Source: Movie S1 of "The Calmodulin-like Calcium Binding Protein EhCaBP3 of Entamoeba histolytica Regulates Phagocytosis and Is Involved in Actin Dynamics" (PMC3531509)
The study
The authors study EhCaBP3, a calmodulin-like calcium-binding protein of the human gut parasite E. histolytica, using fixed-cell staining, live imaging, altered expression and biochemistry, and ask whether it has a part in the uptake of red blood cells (RBCs).

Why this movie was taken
To follow the protein over time in a live, moving amoeba, which fixed cells cannot show. Trophozoites carry a plasmid expressing EhCaBP3 fused to GFP (green, shows where the fusion protein is); the untagged protein is still made as well. Amoebae settled on a glass-bottom dish in warm PBS at 37 °C and were filmed with RBCs present, using a 60× objective. Single panel, green fluorescence; no separate RBC marker is described. The printed clock runs from 0:00 to 4:08 over 125 frames, about 2 s per frame if evenly spaced, although the methods state 8 s intervals. Scale bar 5 µm.

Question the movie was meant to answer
Where is GFP-EhCaBP3 in a living amoeba in the presence of RBCs, and does its distribution change over time?

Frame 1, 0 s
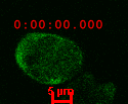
The amoeba, an *Entamoeba histolytica* trophozoite, crawls and feeds by reshaping an actin-rich cortex beneath its plasma membrane. In earlier work on this parasite, an RBC bound at the surface triggers local actin assembly; membrane rises around it as a phagocytic cup, then closes into a phagosome. Calcium is needed for this uptake, and calmodulin-like proteins such as EhCaBP3 could pass the calcium signal to the cytoskeleton. The experiment asks whether GFP-EhCaBP3 stays put or is redistributed as the amoeba moves and meets RBCs.

At the start, the trophozoite is a smooth oval about 18 µm long, and GFP-EhCaBP3 is already unevenly distributed. The fusion protein is enriched along much of the cortex, most strongly in a broad crescent at one end and a smaller patch on one flank, while the cytoplasm holds a weaker, mottled pool. The crescent probably marks a region of active cortex, perhaps a forming pseudopod, but one frame cannot tell front from rear, and thicker cytoplasm there could add signal. A neighbouring amoeba is dimmer, from lower expression or a different focal depth. No cup is recognisable; RBCs are unlabelled, so the darker area inside the crescent could be a vacuole or ingested cell. A nucleus is less likely, because EhCaBP3 has been reported in the nucleus [PMC4263763].

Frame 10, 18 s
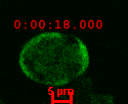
The amoeba builds a second GFP-EhCaBP3-rich zone at the pole opposite the original crescent, so the fusion protein is not fixed in place. Enrichment there begins as a thin cortical line at about 6 s, becomes a continuous arc by 12 s, and by 18 s is a thick crescent, the strongest signal in the cell. That pole advances about 1.5 µm while the old one retracts about 1 µm and its crescent thins. This weakens the idea that the first crescent was an advancing pseudopod; the new one is a better candidate.

Because the new band grows in place while the old one persists, cell rotation is unlikely. Probably freely diffusing protein is captured by newly assembling actin cortex, though a slight tilt in focus could contribute. The new crescent bulges outward, so this looks like protrusion rather than a cup. The weakly labelled gap beside it could be a vacuole, bare cortex or an unlabelled RBC.

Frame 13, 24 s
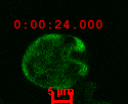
The amoeba now has a cup-shaped pocket in its GFP-EhCaBP3-rich pole, the first structure here that looks like a phagocytic cup. At 20 s a dark cavity with a faint labelled rim lies behind the still continuous crescent. By 22 s the crescent has parted, and at 24 s the pocket is about 4 µm deep with a mouth about 3.5 µm wide. The fusion protein is concentrated in the two lips and only thinly lines the base, as expected if it joins actin assembly that pushes the rims around a target.

My earlier reading of this crescent as simple protrusion now needs revising: it was probably the forming cup, or its wall cut obliquely. Because the cavity appeared before the mouth, part of this rapid opening may be an existing cup turning into the focal plane. The dark pocket could hold a squeezed, unlabelled RBC, or only fluid, as in macropinocytosis. The dark round area beside the upper lip stays enclosed, which favours a vacuole.

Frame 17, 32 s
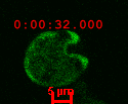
The amoeba keeps its cup open, and GFP-EhCaBP3 now lines it as one continuous band. At 24 s the base was thin and patchy; from 26 to 32 s it becomes a rounded, evenly labelled wall running into both lips, and the lower lip's signal becomes more compact. The lips remain the strongest sites, so the fusion protein probably marks the whole cup cortex, densest where the rims are built. A clearer focal plane could account for some of the gain at the base.

The cup has not begun to close: its inner width stays near 3.5 µm, and the lip tips, if anything, stand farther apart. Both lips and base instead shift together by about 2 µm toward the side with the enclosed vacuole, so this pole is probably turning or bending. The cup's persistence argues against a passing optical slice. Its rounded base could fit a deformed RBC, but no particle is visible, so a fluid-filled cup remains possible.

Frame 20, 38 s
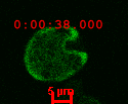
The amoeba holds its cup open while the whole cell creeps sideways, about 1-1.5 µm toward the flank with the enclosed vacuole. That flank advances, the opposite one retracts, and both lips and base travel along together. This revises my suggestion at 32 s that the pole alone was turning or bending, at least for this interval. The dim neighbour does not follow, so stage drift is an unlikely cause.

GFP-EhCaBP3 stays densest at the two lips, with a fainter, fluctuating lining at the base. Its persistence on moving lips suggests the fusion protein is retained in, or continually recruited to, the cup cortex. The lower wall straightens and its lip becomes blunter, probably as its supporting cortex is remodelled, but the mouth barely narrows and closure has not started. A stalled cup could reflect an RBC that is hard to pull in, or a cup without firm cargo; no RBC is visible to decide. The enclosed vacuole looks smaller by 38 s, perhaps from shrinkage or a focal shift.

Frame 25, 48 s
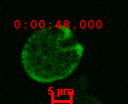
The amoeba narrows its cup for the first time, though without closing it. The gap between the lip tips falls from roughly 4.5 to 3 µm, mainly because the lower lip swings toward the upper one. Its wall levels off by 42 s, and by 48 s it slopes toward the opposite lip, with the tip hooking inward. This could be early closure, but the whole cup also turns by roughly 10° around the cell over these seconds, so unequal movement of the lips during turning could narrow the mouth too.

GFP-EhCaBP3 stays concentrated at both moving lips while the base becomes fainter. This fits retention where actin probably builds and bends the rims, with less needed at the base, although blurring of the base could be a focal shift. Calcium or myosin could help draw the rims together, but neither is visible.

The whole pole also shifts back by 1-2 µm as the opposite end bulges slightly, so cell rounding may contribute to the narrowing. The mouth remains open, and no RBC can be seen in the dark pocket, so uptake is unproven.

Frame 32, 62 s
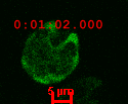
The amoeba reopens its cup instead of sealing it, as the cup turns about 30° further around the cell. The gap between the lips widens from about 3 to 4 µm, so the narrowing seen at 48 s did not lead to closure. The upper lip swings back about 4 µm, mostly before 56 s, while the lower lip follows by only about 3 µm, turning the pocket into a broad V. The cortical patch on the opposite flank shifts in the same rotational direction, so the cell is probably turning partway, with the lips moving unequally on top of that. A changing slice through a tilted cup could exaggerate the widening.

GFP-EhCaBP3 stays densest in the lower lip and continuous along its wall. The upper lip's signal becomes diffuse, then looks more compact at 62 s, partly under the clock. The fusion protein therefore remains cup-associated without closure, perhaps on cortex still being remodelled. Cortical enrichment opposite the cup also broadens, possibly where the cell contracts as it rounds. No RBC is discernible, so a failed grip on cargo is only a guess.

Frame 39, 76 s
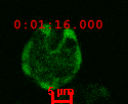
The amoeba deepens its cup without sealing it. The cup keeps turning around the cell, by about 15°, and both lips shift about 1.5 µm in that direction, mostly by 68 s, which brings the lower lip nearly level with the other. The base meanwhile moves about 1 µm the opposite way with the cell body. The shallow V becomes a steeper pocket, roughly 4.5 to nearly 6 µm deep. The mouth narrows slightly, to about 3.5 µm, but after the earlier reopening this is weak evidence for closure.

GFP-EhCaBP3 remains densest in both lips, and the lower one becomes broad and blunt; actin assembly could support rim growth there, on top of the turning. The base lining stays thin and uneven. A rounded, weakly labelled space becomes clearer just behind the lower lip, probably a vacuole, although an ingested cell cannot be excluded.

The fusion protein also redistributes elsewhere: the crescent opposite the cup thins and breaks into patches as a flank band lengthens and thickens. Cortical enrichment is therefore not exclusive to the cup, and part of it probably reflects general shape change.

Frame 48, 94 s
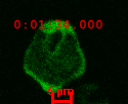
The amoeba now appears to close its cup, with a thick GFP-EhCaBP3-rich roof spanning the former mouth. The gap between the lips shrinks almost steadily, from about 3.5 µm at 76 s to 2 µm at 90 s and 1.5 µm at 92 s, then is bridged at 94 s. Such gradual approach suggests that the rims met, but the sudden last step could also include a roof tilting into focus, and the clock covers part of it. Membrane sealing cannot be seen.

The fusion protein stays dense in both lips as they converge and extends across the bridge, while the pocket walls and base are thinly labelled. In fixed cells of this parasite, EhCaBP3 joins the forming cup and stays until the phagosome forms, and its binding to myosin IB suggests a part in closure [PMC4192601]; the label here would fit, probably with actin that extends and joins the rims. The pocket is now narrow, about 2 µm across, and could hold a squeezed RBC or only fluid.

The opposite pole tapers and gathers cortical label as the flank band thins, perhaps from local contraction. The vacuole behind the lower lip becomes indistinct, possibly leaving focus.

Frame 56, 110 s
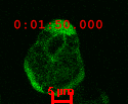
The amoeba keeps its pocket enclosed for the whole interval, so the bridging at 94 s probably was cup closure rather than a brief tilt of the roof into focus, although an opening above or below this plane remains possible. The narrow slit becomes an oval compartment by 100 s, about 3 µm across and outlined all round by a thin GFP-EhCaBP3 rim. Relaxation of its walls would explain the rounding, though a focal shift probably helped reveal the rim. No RBC is discernible inside.

The fusion protein stays concentrated in the thick cap over the former mouth, while the compartment wall carries little. This suggests that EhCaBP3 persists where the rims met, perhaps on cortex still being remodelled or starting a pseudopod. By 108–110 s the compartment's inner end is pointed, with a small spot of label of uncertain meaning.

The opposite pole rounds out, and its cortical label shifts from the tip to one flank, so enrichment there again follows shape change.

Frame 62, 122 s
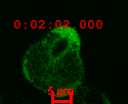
The amoeba keeps its compartment enclosed for another 12 s, strengthening the case for cup closure, while the cortex around it is reorganised. The cap draws back steadily by about 1.5 µm, and its GFP-EhCaBP3 shifts from the former mouth toward one flank. A cap driving a new pseudopod should advance, so my suggestion at 110 s of a starting pseudopod looks less likely; contraction or continued remodelling of the closure site fits better.

The compartment's pointed inner end, with its labelled spot, lasts until about 118 s, then fades as the outline becomes a shorter oval. The tip may be relaxing as cortex there disassembles, but it could also be leaving focus. The fusion protein still only thinly lines the wall, and no RBC is discernible inside.

The band on the far flank thins and dims as the body rounds and a shallow notch sets off the capped pole. Probably that cortex is releasing protein to the cytoplasm, although a change in focal plane could contribute.

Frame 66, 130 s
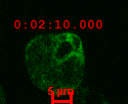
The amoeba loses most of the GFP-EhCaBP3 signal from the cap over its compartment within about 4 s. The cap stays thick until 126 s; by 130 s its strongly labelled area has fallen by about 60%, leaving a patch near the former mouth and a thin line along the flank. Disassembly of the actin that probably holds the protein there would fit. Bleaching is unlikely to act so abruptly and locally, but the pole changes shape at the same time, so the cap may partly have moved out of the focal plane.

The compartment persists as a broad oval, and its GFP-EhCaBP3 rim becomes more continuous by 126 s and hardly dims as the cap fades. In this plane, then, the cap loses label while the wall keeps it. In fixed cells, EhCaBP3 stays until the phagosome separates from the plasma membrane, whereas EhCaBP1 leaves before closure [PMC4192601], so a lasting rim would suit a phagosome. A macropinosome in this parasite also keeps an F-actin coat for about a minute [PMC11560011], and no RBC is discernible to decide.

A dark space about 2 µm wide opens between the compartment and the flank membrane, probably a vacuole or cleared cortex. The capped pole retracts about 2 µm while the neighbouring shoulder rises, erasing the notch; relaxing cortical tension could let the cell round up this way.

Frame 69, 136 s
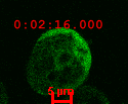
The amoeba regains a GFP-EhCaBP3-rich cortex over the pole that had lost its cap, but most of the change arrives in one 2-s step that probably includes a shift in focal plane. By 134 s the fusion protein is returning as lines on the shoulder and flank, which could mark renewed actin assembly. At 136 s a continuous arc about 2 µm thick covers both. In the same step much of the outline moves about 1 µm toward the flank, a dark vacuole appears deep in the cell body, and a neighbouring cell's edge becomes clearer. Cortical assembly alone would not change all of these at once, so part of the arc may already have been present above or below the plane. Another neighbour stays still, so stage drift is unlikely.

The compartment's lumen looks rounder and smaller at 136 s, and its rim, still even at 134 s, blurs. A plane moving off its middle would do this, so neither shrinkage nor loss of fusion protein is secure. The cytoplasm separating it from the surface thickens already by 134 s, which is consistent with a detached vesicle but does not prove one.

The dark flank space is replaced by several smaller ones by 134 s, mostly gone at 136 s. They may be small vacuoles, or a bleb whose cortex is regrowing. No RBC is discernible.

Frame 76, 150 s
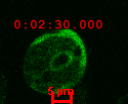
The amoeba keeps its internal compartment, and a GFP-EhCaBP3 rim is again visible around it. The rim is faint at 140 s, then sharpens into a closed oval by 148 s, with a lumen about 4 by 2.5 µm. Its blurring at 136 s was therefore probably focal, and the neighbour's edge fades as the rim sharpens, so focus matters here too. A labelled patch between the compartment and flank cortex becomes a compact spot by 144 s, then merges with the rim's outer end, perhaps as leftover actin-rich cortex from closure. The oval is probably the enclosed cup, but focal changes weaken that link. A nucleus is less likely, because EhCaBP3 has been reported in the nucleus [PMC4263763] and this interior is dark; no RBC is discernible.

The cortical fusion protein tightens into a narrower flank band and a thick, slightly bulging cap. The flank and the opposite side both move back by 1-1.5 µm, so the cell as a whole returns toward its earlier position rather than withdrawing a pseudopod; local cortical remodelling would account for the narrower band. A dark space, probably a vacuole, reappears beneath the flank.

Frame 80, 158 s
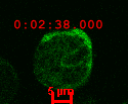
The amoeba's internal compartment now appears joined to the space beneath the flank cortex, so it may not be a detached vesicle. Its GFP-EhCaBP3 rim is a sharp closed oval at 152 s. By 154 s the outer end is missing, and the lower wall runs on as a thin line to the flank. By 158 s the wall forms a U facing that cortex, and the separate dark vacuole is no longer distinct. This could be a vacuole fusing with the compartment, or a tilted focal plane revealing a neck that still tethers the cup. The flank band stays continuous across the U, so the cup has not visibly reopened to the outside. A nucleus now seems even less likely, and no RBC is discernible.

The cell also shifts about 2 µm toward the flank, nearly all of it between 156 and 158 s with both sides moving together, and its outline becomes slightly smaller. So abrupt a move could be a true lurch, but a change in the plane through the rounded cell may exaggerate it. Cortical GFP-EhCaBP3 thins along the flank and compacts at the opposite shoulder, probably as cortex is remodelled during this movement.

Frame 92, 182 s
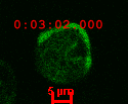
The amoeba keeps the V-shaped pocket against its flank for the whole 24 s, so the join seen at 158 s is unlikely to be a momentary slice. The U sharpens into a V by 166 s and its apex shifts outward by about 1.5 µm, making the pocket shallower. The lower wall reaches the flank cortex, where GFP-EhCaBP3 condenses into a dense patch by 182 s, while the flank over the dark mouth thins but stays continuous. This resembles a cup still tethered to the surface beneath a thin roof, so the complete closure I favoured from 94 s is now less secure; a vacuole pressed against the membrane is also possible. The pocket's wall label becomes patchy at 182 s, and no RBC is discernible.

The cell also moves about 1.5 µm toward the capped pole, mostly after 170 s, without the neighbour following. The fusion protein thickens at the shoulder and fades from the rear cortex, probably as actin cortex becomes concentrated at the advancing side.

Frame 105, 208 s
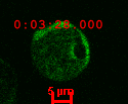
The amoeba reshapes its V-shaped pocket into a compact oval compartment under the flank cortex, while GFP-EhCaBP3 builds up on its inward-facing wall. The wall is thin and partly blurred until 190 s, then thickens at the apex by 196-200 s. By 204-208 s it is a short, dense C around a dark lumen about 3 by 4.5 µm. The apex moves roughly 1.5 µm outward, and the lower wall's line to the flank disappears as labelled cytoplasm rounds off that end. The fusion protein has probably been recruited again with local actin, which could squeeze or push the compartment, although a sharper focal plane may add to the gain.

The tethered cup I favoured at 182 s is now less convincing: a closed compartment pressed against the cortex fits better, but a neck outside this plane remains possible. The flank's dense patch spreads into a continuous band over the lumen, so there is no visible reopening, and no RBC is discernible.

The cell also rounds and spreads about 1 µm toward the opposite shoulder, where the cortical label becomes more diffuse.

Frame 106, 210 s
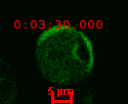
The amoeba lurches about 1 µm toward the compartment flank in 2 s, and the compartment travels with it. Both the flank and the opposite side shift that way while the neighbour's edge stays put, so stage drift is unlikely. The inner wall keeps its distance from the flank cortex, as expected if the compartment is held in place just beneath it.

The dense GFP-EhCaBP3 apex spreads into a longer, thinner chevron, and its lower arm again slants toward the flank. The compact, rounded shape I described at 208 s was therefore brief or partly focal, and a tether to the surface is as open a possibility as a closed compartment. The wall may be under tension as the cell moves, but signal from another cell appearing nearby hints at a focal change. The flank band remains continuous, with no reopening and no discernible RBC.

The fusion protein also forms a more even, thicker arc at the opposite shoulder, probably remodelled cortex. That side is now retracting, so enrichment does not simply mark the advancing edge.

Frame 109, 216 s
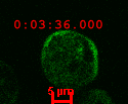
The amoeba loses the sharp GFP-EhCaBP3 lining on the inner wall of its compartment within 6 s. The chevron is shorter and uneven by 212 s, a diffuse streak at 214 s, and by 216 s only a small patch with scattered spots. The dark lumen narrows from about 3 to 2 µm and its inner boundary blurs. Disassembly of the actin that probably holds the fusion protein there would fit, as would the wall tilting or leaving the focal plane. Focus deserves real weight, because another cell nearby becomes clearer over the same seconds and this lining has faded and returned before. The loss therefore cannot be read as a maturing phagosome, and no RBC is discernible.

The flank band stays strong and continuous, so there is no visible reopening and a uniform loss of signal is unlikely. The cell keeps moving about 1.5 µm toward that flank, while cortical label at the retracting shoulder thins and extends down the rear side, probably as cortex is remodelled there.

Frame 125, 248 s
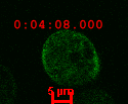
The amoeba gathers its cortical GFP-EhCaBP3 into one flank crescent, then lets most of it go. The opposite shoulder has lost its band by 222 s. The flank band shortens to a compact crescent about 2 µm thick by 232 s, as that surface bulges roughly 1 µm, then thins and dims from about 238 s as the bulge eases. Brief actin assembly followed by disassembly would fit. A neighbouring cell also dims, so focus may contribute, but the interior signal hardly changes and a thin band reappears on the opposite side, arguing against bleaching or a uniform loss.

The compartment's lumen stays visible beneath the flank until at least 242 s, yet its dense inner lining does not return. I therefore give real loss of the fusion protein more weight than at 216 s. A rimless round space about 2.5 µm wide becomes clearer deeper inside by about 224 s and persists; it could be a vacuole or ingested cell, and less likely a nucleus, given reports of nuclear EhCaBP3 [PMC4263763].

Over the movie, GFP-EhCaBP3 concentrates at cup-like and other cortical sites, then disperses. Without a visible RBC, uptake remains unproven.

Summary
*E. histolytica* trophozoites move and feed by remodelling an actin-rich cortex; in earlier work, bound RBCs trigger actin assembly into a phagocytic cup, where EhCaBP3 stays until the phagosome forms [PMC4192601]. Here the amoeba starts with a GFP-EhCaBP3 crescent at one pole, then builds another at the opposite pole by 18 s. A cup appears there by 24 s, with the fusion protein densest in its lips and thinner at its base. The mouth narrows by 48 s and reopens by 62 s while the cup turns around the cell, then narrows slowly and is bridged by a labelled roof at 94 s. A thinly lined compartment lies beneath a thick cap until 126 s. The cap fades by 130 s; a broad cortical arc appears at 136 s, in a sudden step that probably includes a change of focal plane. The pocket looks like a closed oval at 148-152 s and a U or V against the flank from 158 s, so full detachment is uncertain. Its wall brightens at 204-208 s and fades by 216 s. By 248 s the cell is round, with weaker, patchy cortical label. Actin assembly and disassembly probably drive many of these changes, but focal shifts contribute.

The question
The movie answers this partly. GFP-EhCaBP3 is in the cytoplasm and, unevenly, at the cortex (0 s), and its distribution clearly changes within seconds. It concentrates at the lips of a cup-like pocket (24-48 s), at the roof and cap (94-126 s; see 122 s), and along an internal compartment's rim (148-158 s), then becomes weaker and more dispersed (248 s). The movie does not show that RBCs cause this: none is discernible, so the cup could be macropinocytic, and enrichment also occurs away from it. Without free GFP or a membrane marker, folded membrane or thicker cytoplasm could explain some signal.

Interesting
1. The cup narrows by 48 s, reopens by 62 s and is bridged only by 94 s, after about 30 s of slow narrowing. Closure may be reversible until the rims meet, perhaps depending on grip on cargo. Confidence is low to moderate, because the cup was turning during the first narrowing and tilt could mimic it. Fast 3D imaging with labelled RBCs and a fluid dye would test it.

2. The cap loses most of its GFP-EhCaBP3 between 126 and 130 s while the compartment rim hardly dims. The two sites may hold the protein differently, for example through distinct actin networks or local calcium; in fixed cells EhCaBP3 also outlasts some partners at closing cups [PMC4192601]. Confidence is low, given the focal change that probably follows at 136 s. Imaging with actin and calcium reporters, plus FRAP at each site, would test it.

3. Cortical crescents form and fade away from the cup, and one marks a retracting shoulder at 210 s. EhCaBP3 may follow cortical remodelling or contraction rather than uptake alone. Confidence is moderate. Filming without RBCs, with free-GFP and membrane controls and actin or myosin inhibitors, would test it.

